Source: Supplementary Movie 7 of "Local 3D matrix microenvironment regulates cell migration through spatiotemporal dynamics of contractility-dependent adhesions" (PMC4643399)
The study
The authors make 3D rat-tail collagen gels with different fibre architectures by polymerizing them at different temperatures, and film how human fibroblasts form adhesions to the fibres and migrate through the gels.

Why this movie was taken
It follows adhesions and the nearby matrix together in one gel type. A human foreskin fibroblast (HFF) expressing EYFP-paxillin, an adhesion protein, sits in highly reticular (HR) collagen, polymerized at 37 °C at 3 mg/ml. No drug treatment is mentioned. Left panel: paxillin green, fluorescently labelled collagen red. Right panel: paxillin alone in white, with tracking marks overlaid by software; the caption says green vectors track adhesions and red vectors track the matrix. These marks are not part of the cell. Images are projections of deconvolved Z-stacks, 30 s between frames, 30 min in total. No clock or scale bar is visible in the first and last frames. The match to Movie 7 rests on file order, layout and frame count; a neighbouring movie is possible.

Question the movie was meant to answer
How do an adhesion and the collagen next to it move relative to each other over time?

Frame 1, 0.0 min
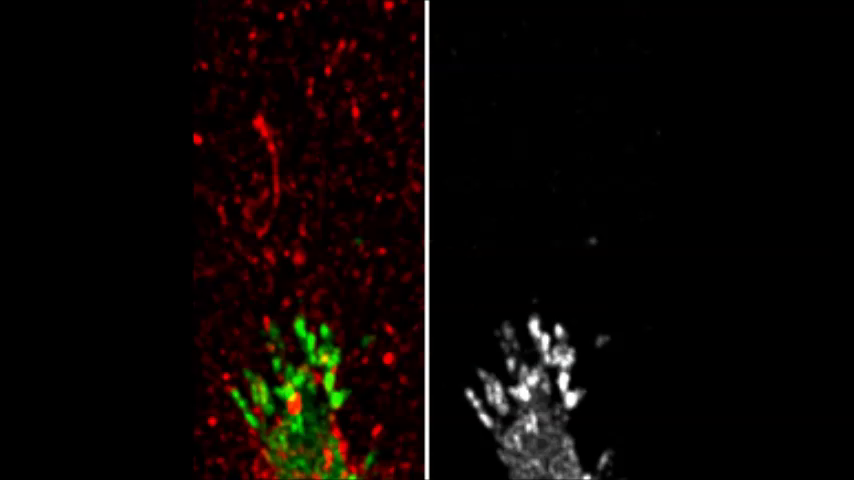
A fibroblast is gripping a collagen gel with the front of a protrusion, through adhesions in which integrins bind collagen outside and connect, via talin, vinculin and paxillin, to contractile actin bundles inside. In fibroblasts generally, actin polymerization extends the edge, new adhesions form beneath it, and myosin II pulls them rearward. A firmly coupled adhesion should drag its fibre along. One that slips, or sits on a fibre too compliant or poorly anchored to resist, should move differently from the matrix or fail to mature. Gel polymerized at 37 °C typically has short, thin, densely meshed fibres, so the movie asks how far pull on an adhesion carries into the collagen beside and ahead of it.

The cell already has many adhesions: EYFP-paxillin is concentrated in elongated plaques fanning out from the protrusion, as expected if each lies along a line of tension, while dimmer paxillin behind them is probably largely cytoplasmic. The collagen is mostly puncta and short segments, with one long curved fibre ahead of the cell as a useful landmark. Brighter collagen borders the cell's flanks, perhaps gathered by earlier pulling, though one frame cannot show that. No displacement can be judged yet.

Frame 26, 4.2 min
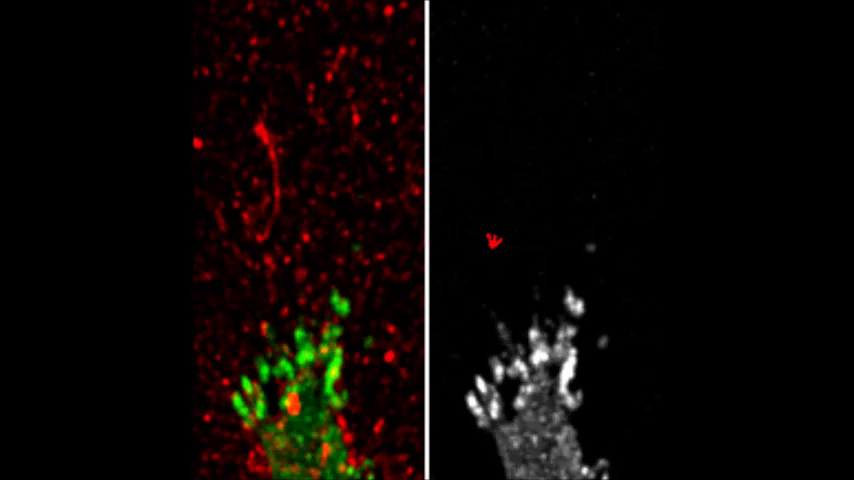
The fibroblast is extending its front at two places while pulling the collagen ahead toward itself. On one side, paxillin first appears faintly beyond the existing plaques at about 0.7 min, spreads by 1.3 min, and brightens into a compact patch by 4.2 min. This is a new adhesion recruiting paxillin and probably coming under load. It has so far stayed nearly in place.

From about 0.5 min a very faint paxillin strand also reaches from the central plaques to just behind a collagen punctum ahead of them. That punctum moves toward the cell about two and a half times as far as the collagen around it, so a process too thin to see well is probably already pulling on it.

The foremost central plaque retreats slightly and shortens. The paxillin streaks farther back fade by about 3 min, suggesting disassembly. Along one flank, plaques join into a longer band.

The long curved fibre and puncta well ahead shift toward the cell, as does the red matrix vector from 1.0 min. Collagen along one flank shifts the same way, but along the other it moves forward, so uniform stage drift cannot explain it all. Myosin-driven pull probably spreads through the connected mesh. No adhesion vector is visible yet.

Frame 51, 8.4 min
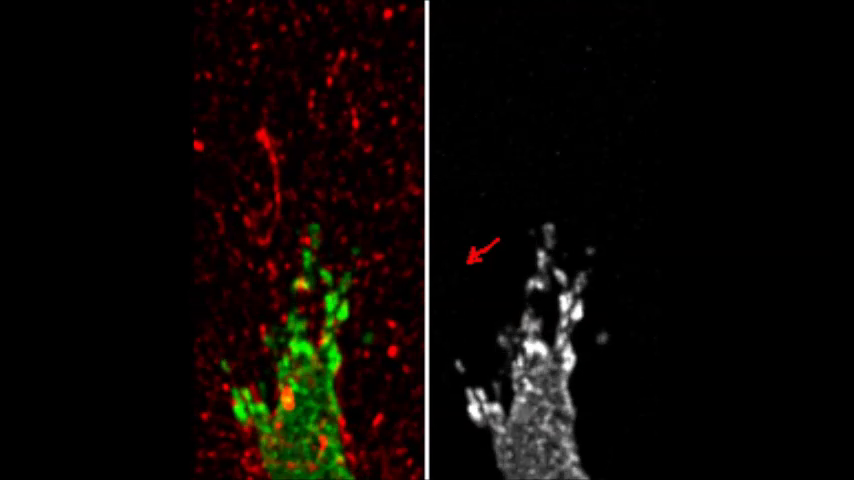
The fibroblast is building the faint central strand into a second, narrower extension and anchoring it in steps. Paxillin there is still dim and diffuse at 4.9 min, then brightens and reaches farther by 7.1 min. By 8.4 min it has resolved into a chain of spots beside the end of the long curved fibre, as if cytoplasm entered first and adhesions assembled afterward. The collagen punctum along this chain keeps moving rearward, about twice as far as the collagen around it, and paxillin gathers over it from about 7.4 min. The cell was therefore probably pulling on it before a visible plaque formed there.

The earlier leading patch roughly holds its position, lengthens into paired plaques and gains neighbours, which suggests firm anchorage. Several rear flank plaques fade.

The curved fibre keeps creeping toward the cell, while collagen along one flank edges forward. This convergence fits contraction centred near the front. The red vector swings and then reverses far more than these landmarks move, so it may reflect local jitter or tracking error. Without a green vector, coupling remains unresolved.

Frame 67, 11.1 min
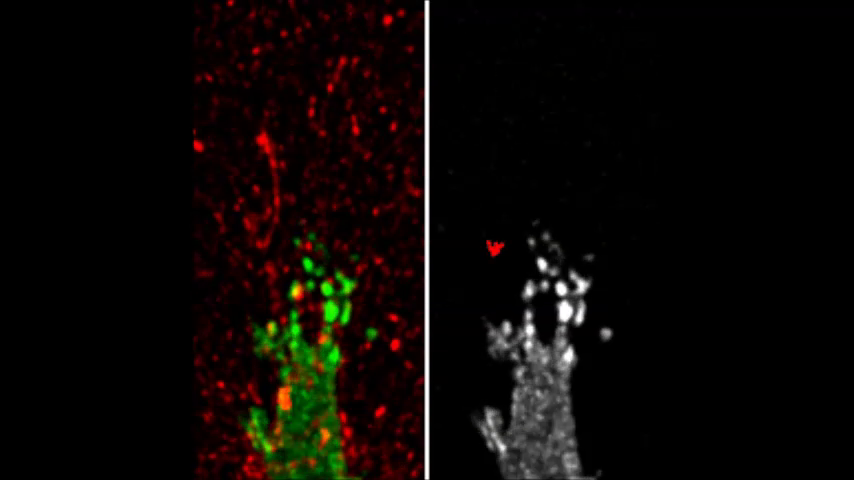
The fibroblast is remodelling its grip, and adhesion and collagen now visibly travel together. The second extension stops advancing: paxillin at its tip breaks into faint spots, while behind it the adhesion arc splits at about 9.8 min into compact plaques. One stays on the gripped collagen punctum as both shift rearward by similar amounts, suggesting firm coupling. An isolated paxillin spot beside the cell also edges forward with neighbouring collagen.

The leading paired plaques now creep back, so their anchorage yields under load. The curved fibre moves only about half as far as the gripped punctum, yet puncta well beyond it move almost as far as the punctum. Displacement therefore does not simply fade with distance; the mesh may carry strain unevenly, or other contacts may add to it. The red vector shrinks to a rearward stub, fitting this small motion better.

Meanwhile, the central plaque behind the front disperses after 9.3 min. The rear flank cluster dims and draws inward, probably releasing its hold. Between them, a side lobe spreads and brightens over a collagen punctum by 10.6 min, indicating a new contact.

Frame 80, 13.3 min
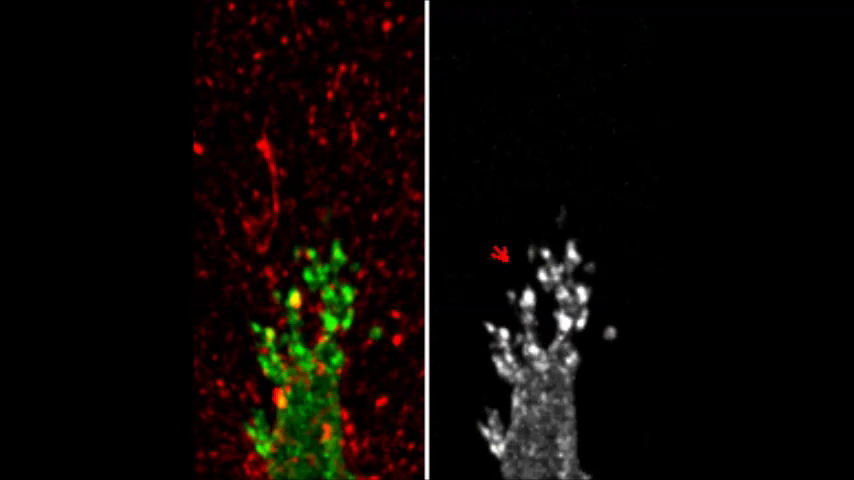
The fibroblast is maturing new contacts while reeling in the ones it already holds. In the side lobe, diffuse paxillin condenses by about 12.1 min into discrete plaques, with a new spot at its outer tip. At the front, a faint strand beside the stalled extension becomes a bright plaque by 13.3 min, and a paler wisp reaches beyond it, probably the next protrusion.

The gripped collagen punctum and its plaque move rearward together again. Paxillin brightens on this punctum during the pull, consistent with load-supported reinforcement. The paired plaques retreat by a similar amount.

The curved fibre and more distant puncta also creep toward the cell, somewhat less than the gripped collagen, while collagen beside the cell edges forward. The mesh therefore appears to carry the pull far ahead with only modest loss. The red vector points rearward, then turns toward the protrusion, in line with this convergence.

The rear flank cluster persists and brightens at its base, so my earlier suggestion that it was releasing looks premature.

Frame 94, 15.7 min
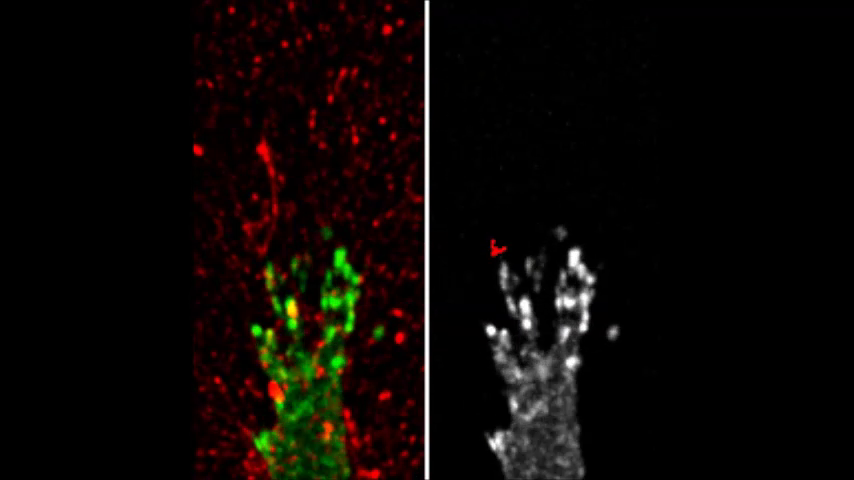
The fibroblast is moving its grip from the stalled second extension to a new one aimed at the near end of the long curved fibre. The stalled extension's plaques dim from about 14.2 min and are reduced to faint spots by 15.3 min. At 14.8 min a thin paxillin strand appears ahead of the gripped collagen punctum. By 15.7 min it has thickened into a beaded row overlapping collagen, probably new adhesions assembling in steps along a narrow protrusion.

The gripped punctum and its elongating plaque again move rearward together, now clearly farther than the curved fibre. Pull is thus stronger, or less fully transmitted, close to this adhesion. The foremost bright plaque retreats about as much as puncta well ahead, while flank collagen moves forward, so convergence continues.

The rear flank cluster loses its outer fingers, but its base shifts forward much like nearby collagen, suggesting it is still attached. The wisp I expected to become the next protrusion has instead shrunk to a compact spot.

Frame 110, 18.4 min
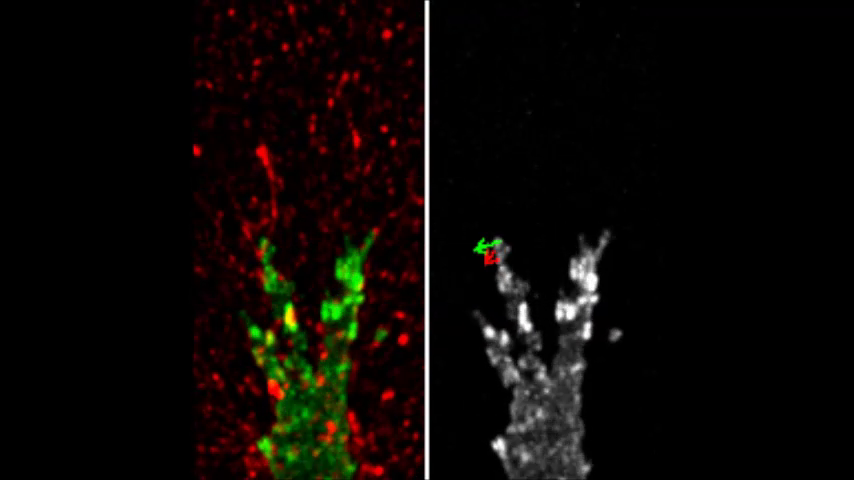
The fibroblast reaches the long curved fibre and anchors near its near end. Faint paxillin advances to it by 17.0 min, then overlaps collagen there and eases back slightly, as expected when protrusion gives way to pulling. A green adhesion vector appears here at 17.5 min and by 18.4 min is longer than the red matrix vector. If both share a scale, this young adhesion may move more than nearby collagen, suggesting slippage. However, the paxillin tip shows little of the outward movement the vector implies, so tracking of its changing shape is another explanation.

At the other side of the front, the bright plaques creep rearward while a thin finger extends from 17.0 min toward a collagen streak, probably actin-driven probing along it. The side lobe also sprouts a fine spike.

The older gripped punctum and plaque still retreat together, and the curved fibre and distant puncta keep drifting toward the cell. The stalled extension's spots and one flank plaque disperse.

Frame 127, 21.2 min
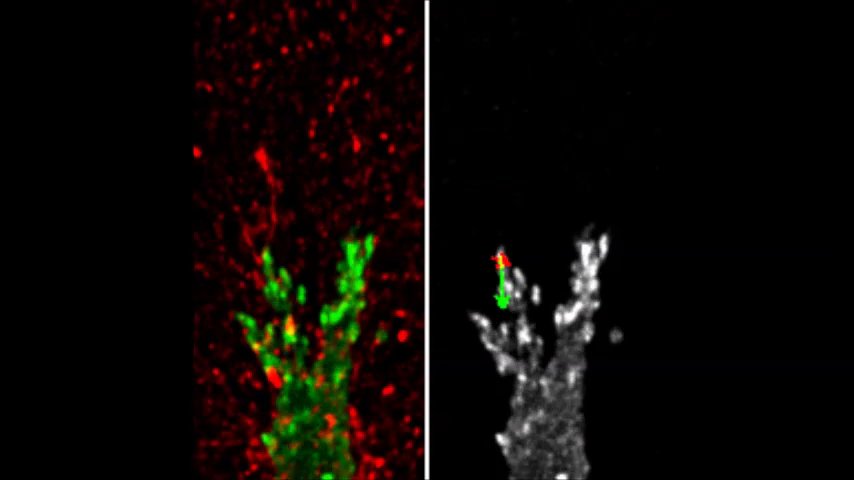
The fibroblast now pulls on its young adhesion at the curved fibre, and the adhesion retreats faster than that fibre follows. The paxillin tip moves rearward while the fibre creeps roughly half as far, so coupling here appears partial: integrins may be slipping, or the paxillin structure may be shortening internally. From 19.4 min the green vector stays rearward and longer than the red, supporting slippage. The sideways vector I noted at 18.4 min was thus probably a tracking error. Vector lengths still exceed the visible displacement, so they are probably scaled or overestimate it.

The beaded row splits into elongated plaques, and a separate spot appearing beside it at 20.7 min grows into a plaque, probably on membrane too thin to see. The older gripped punctum keeps retreating with its plaque, which dims by 21.2 min, perhaps as load shifts to newer contacts.

On the opposite front, the probing finger matures into a bright plaque, and paxillin fills the side lobe's spike. Distant puncta approach while flank collagen moves forward, so contraction continues.

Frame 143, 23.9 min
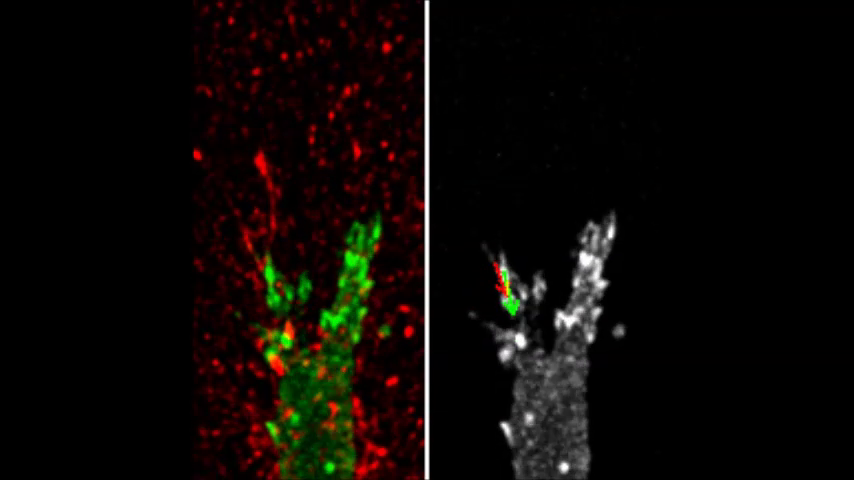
The young adhesion at the curved fibre slips for most of this interval, then briefly moves with its collagen. Until about 23.0 min the paxillin retreats roughly three times as far as the collagen beside it and the fibre. From then to 23.9 min the plaque slows and both move rearward by similar small amounts. The vectors agree in part: the green lengthens until about 22.5 min while the red swings unreliably, and from 23.4 min both point rearward with more similar lengths. A collagen strand meeting the adhesion looks straighter by 23.9 min, so tension is probably building in the matrix and slippage is giving way to firmer coupling, though vector jitter makes the exact switch uncertain. A thin paxillin wisp extends ahead, probably along that strand.

The side lobe withdraws: its outer finger thins and breaks into faint spots. Its remaining adhesion and collagen punctum move forward as the older gripped punctum moves back, so contraction gathers them together.

The opposite extension advances clearly, with parallel paxillin strands forming beyond older plaques that creep rearward. Distant puncta move toward the cell at least as far as the fibre, and collagen ahead of the opposite extension moves farther still.

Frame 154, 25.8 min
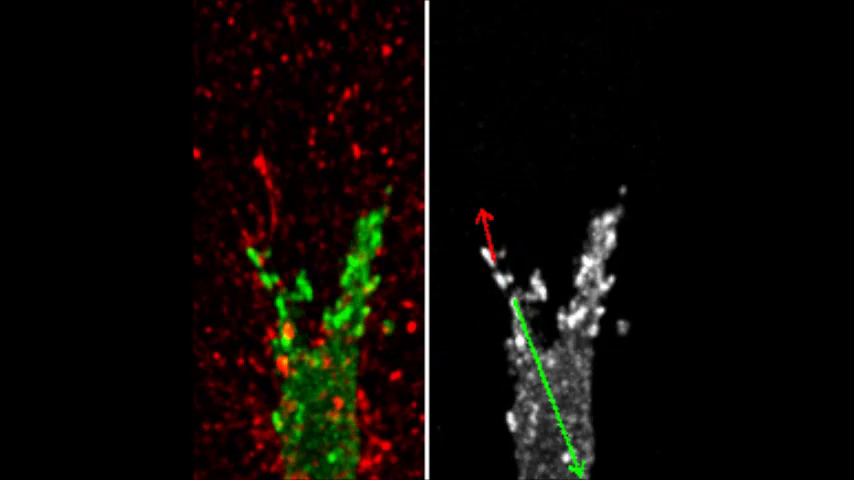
The young adhesion near the curved fibre loses its hold, and the collagen it was holding springs forward. The tracked paxillin retreats, then thins and splits by 25.8 min. The collagen junction beside it, which had been drawn toward the cell since about 15.6 min, turns round at 24.8 min and by 25.8 min has recovered more than a third of that retreat, while puncta farther ahead do not move forward. This local reversal is best read as elastic recoil, so the link had been bearing load even while it slipped. In other fibrous matrices, adhesion failure likewise releases stretched fibres (PMC6414652). The red vector turns forward in agreement, though its length exceeds the real displacement. The green vector lengthens rearward from 24.6 min, probably inflated by the splitting plaque. The curved fibre itself nearly stalls.

Meanwhile the cell builds a replacement ahead: the wisp along the straightened strand brightens from about 24.3 min into a compact plaque that keeps almost the same position.

The side lobe collapses into the cell, its collagen punctum moving inward beside it. The opposite extension fills with paxillin and advances, with a small new spot beyond its tip by 25.8 min. Rear plaques and flank collagen shift forward together while distant puncta creep toward the cell, so contraction persists despite the local release.

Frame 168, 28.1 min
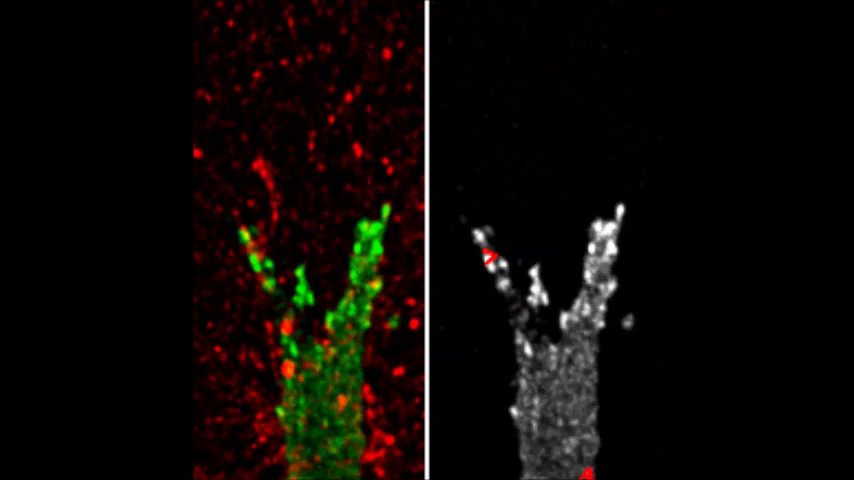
The fibroblast completes its handover at the curved fibre and switches the opposite extension from advance to pulling. The old link behind the fibre-end plaques breaks into faint spots by 26.6 min, and its green vector disappears with it, so that adhesion has largely disassembled rather than matured. The collagen junction beside it finishes springing forward by about 26.5 min, having recovered about two-thirds of its earlier retreat, and then nearly holds still.

The replacement plaques creep back along the strand even as this collagen moves forward and stops, so they slide past it or shorten rather than carry it. They now overlap more collagen, and the faint tip ahead condenses by 28.1 min into another plaque. The red vector shrinks and swings sideways as the recoil ends.

The opposite extension's small tip spot brightens and retreats steadily, joining its plaques, which move back about half as far. Collagen puncta just ahead follow by roughly the plaques' distance while those farther out shift little, suggesting firm grip by the plaques but slippage or shortening at the tip.

The older gripped punctum at the fading link's base also edges forward, probably part of the same release. The detached spot beside the cell again moves forward with flank collagen.

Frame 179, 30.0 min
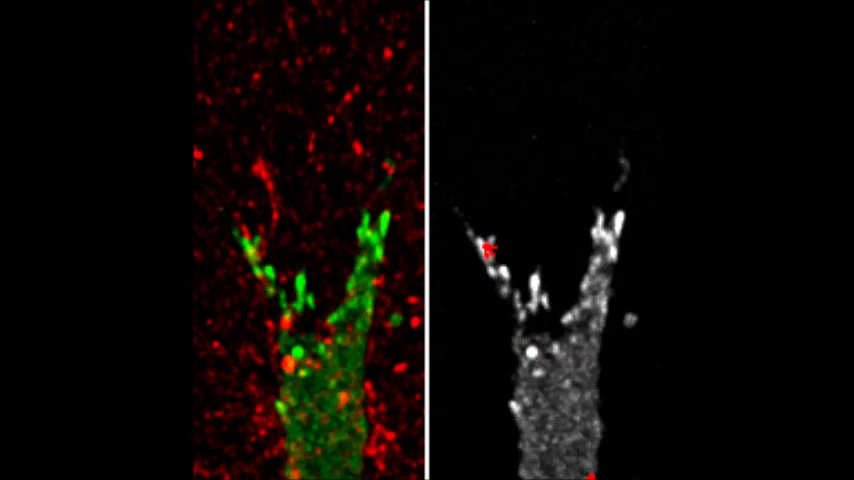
The fibroblast ends the movie still pulling, while rebuilding part of the link I had called largely disassembled. From 28.5 min paxillin spots reappear behind the fibre-end plaques, and by 30.0 min they form a chain back toward the cell body. The fibre-end plaques retreat while the curved fibre barely moves, so they are probably slipping or shortening. A thin paxillin wisp extends ahead of them. The red vector keeps turning and no green one returns, so tracking adds little.

At the chain's base, a plaque brightens from 29.0 min, drifts inward and is round by 30.0 min, while the formerly gripped collagen puncta edge forward. That divergence suggests lost coupling and tension, although internalized membrane is possible.

The opposite extension narrows. Its tip plaque elongates rearward as a second finger grows beside it, and faint paxillin appears beside collagen farther ahead at 30.0 min, perhaps a new probe. Flank collagen, its plaque and the detached spot still move forward together. Coupling here thus varies between adhesions and over time.

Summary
The fibroblast pulls itself into the gel through paxillin-containing adhesions that link collagen-bound integrins to contractile actin. It repeatedly extends a thin process, assembles adhesions in steps, pulls, then keeps or abandons the contact. Its first new patch forms by 4.2 min. A faint central strand, present from about 0.5 min, becomes a second extension anchored by 8.4 min, and the collagen punctum it grips is drawn steadily rearward. As that extension fades (14–15 min), another grows and reaches the curved fibre by 17.0 min. Its young adhesion slips, couples briefly near 23.0–23.9 min, then breaks up by 26.6 min; the collagen beside it springs forward while a replacement forms ahead. The opposite extension advances until about 26 min, then pulls, ending with elongated plaques. By 30.0 min the broad front has become two arms.

Collagen ahead moves toward the cell throughout. Collagen along one flank moves forward from the start, and along the other from about 8.4 min. What appears to be the same cell in a wider companion movie shows collagen far behind moving forward too, so stage drift cannot explain the convergence. It is best explained by actomyosin contraction carried through a connected mesh, though neither myosin nor force was imaged.

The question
The movie answers partly: adhesion and collagen can move together or separately, depending on the contact and its stage. Coupling is clearest in the older plaque and its punctum, whose displacements agree within about a tenth from 8.4 to 21.2 min. At the curved fibre, the adhesion moves about three times as far as adjacent collagen from 18.4 to 23.0 min and matches it only briefly. When it breaks, that collagen loses about two-thirds of its retreat between 24.8 and 26.5 min. A slipping adhesion can therefore still carry load. The replacement plaques then retreat while the fibre barely moves.

The adhesion vector is present only from about 17.5 to 26 min, and both vectors jitter or exceed visible motion. Slippage therefore cannot be separated firmly from shortening or splitting of the plaque. With only one cell and one gel, the movie cannot show how architecture affects coupling.

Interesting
1. Puncta far ahead travel about as far as the curved fibre over 30 min, and some ahead of the opposite arm travel half as far again. The mesh may transmit strain beyond gripped fibres. I am confident of the convergence, less so of its cause, since unseen adhesions or other cells could contribute. Test: map 3D displacement before and after blebbistatin, or after laser-cutting the mesh between.

2. Collagen recoils locally as the young adhesion breaks, while collagen farther ahead does not. Elastic release on adhesion failure is known in other fibrous matrices (PMC6414652). I am confident of the recoil, less so that it precedes rather than follows paxillin loss. Test: image faster, with a tension sensor, and cut single adhesions by laser.

3. A paxillin spot apparently detached beside the cell persists and moves with flank collagen. It could be an adhesion on thin membrane or a fragment left on a fibre. Persistence is clear; identity is a guess. Test: add a membrane marker and measure paxillin turnover by FRAP, since exchange would suggest connection.

4. After its link weakens, a plaque moves inward and becomes round by 30.0 min, and another round paxillin body lies inside the cell's outline at 23.9 min. These could be collapsed adhesions or, more speculatively, internalized material; confidence is low. Test: image integrin, endosome markers and a surface-quenchable integrin label, with and without dynamin inhibition.

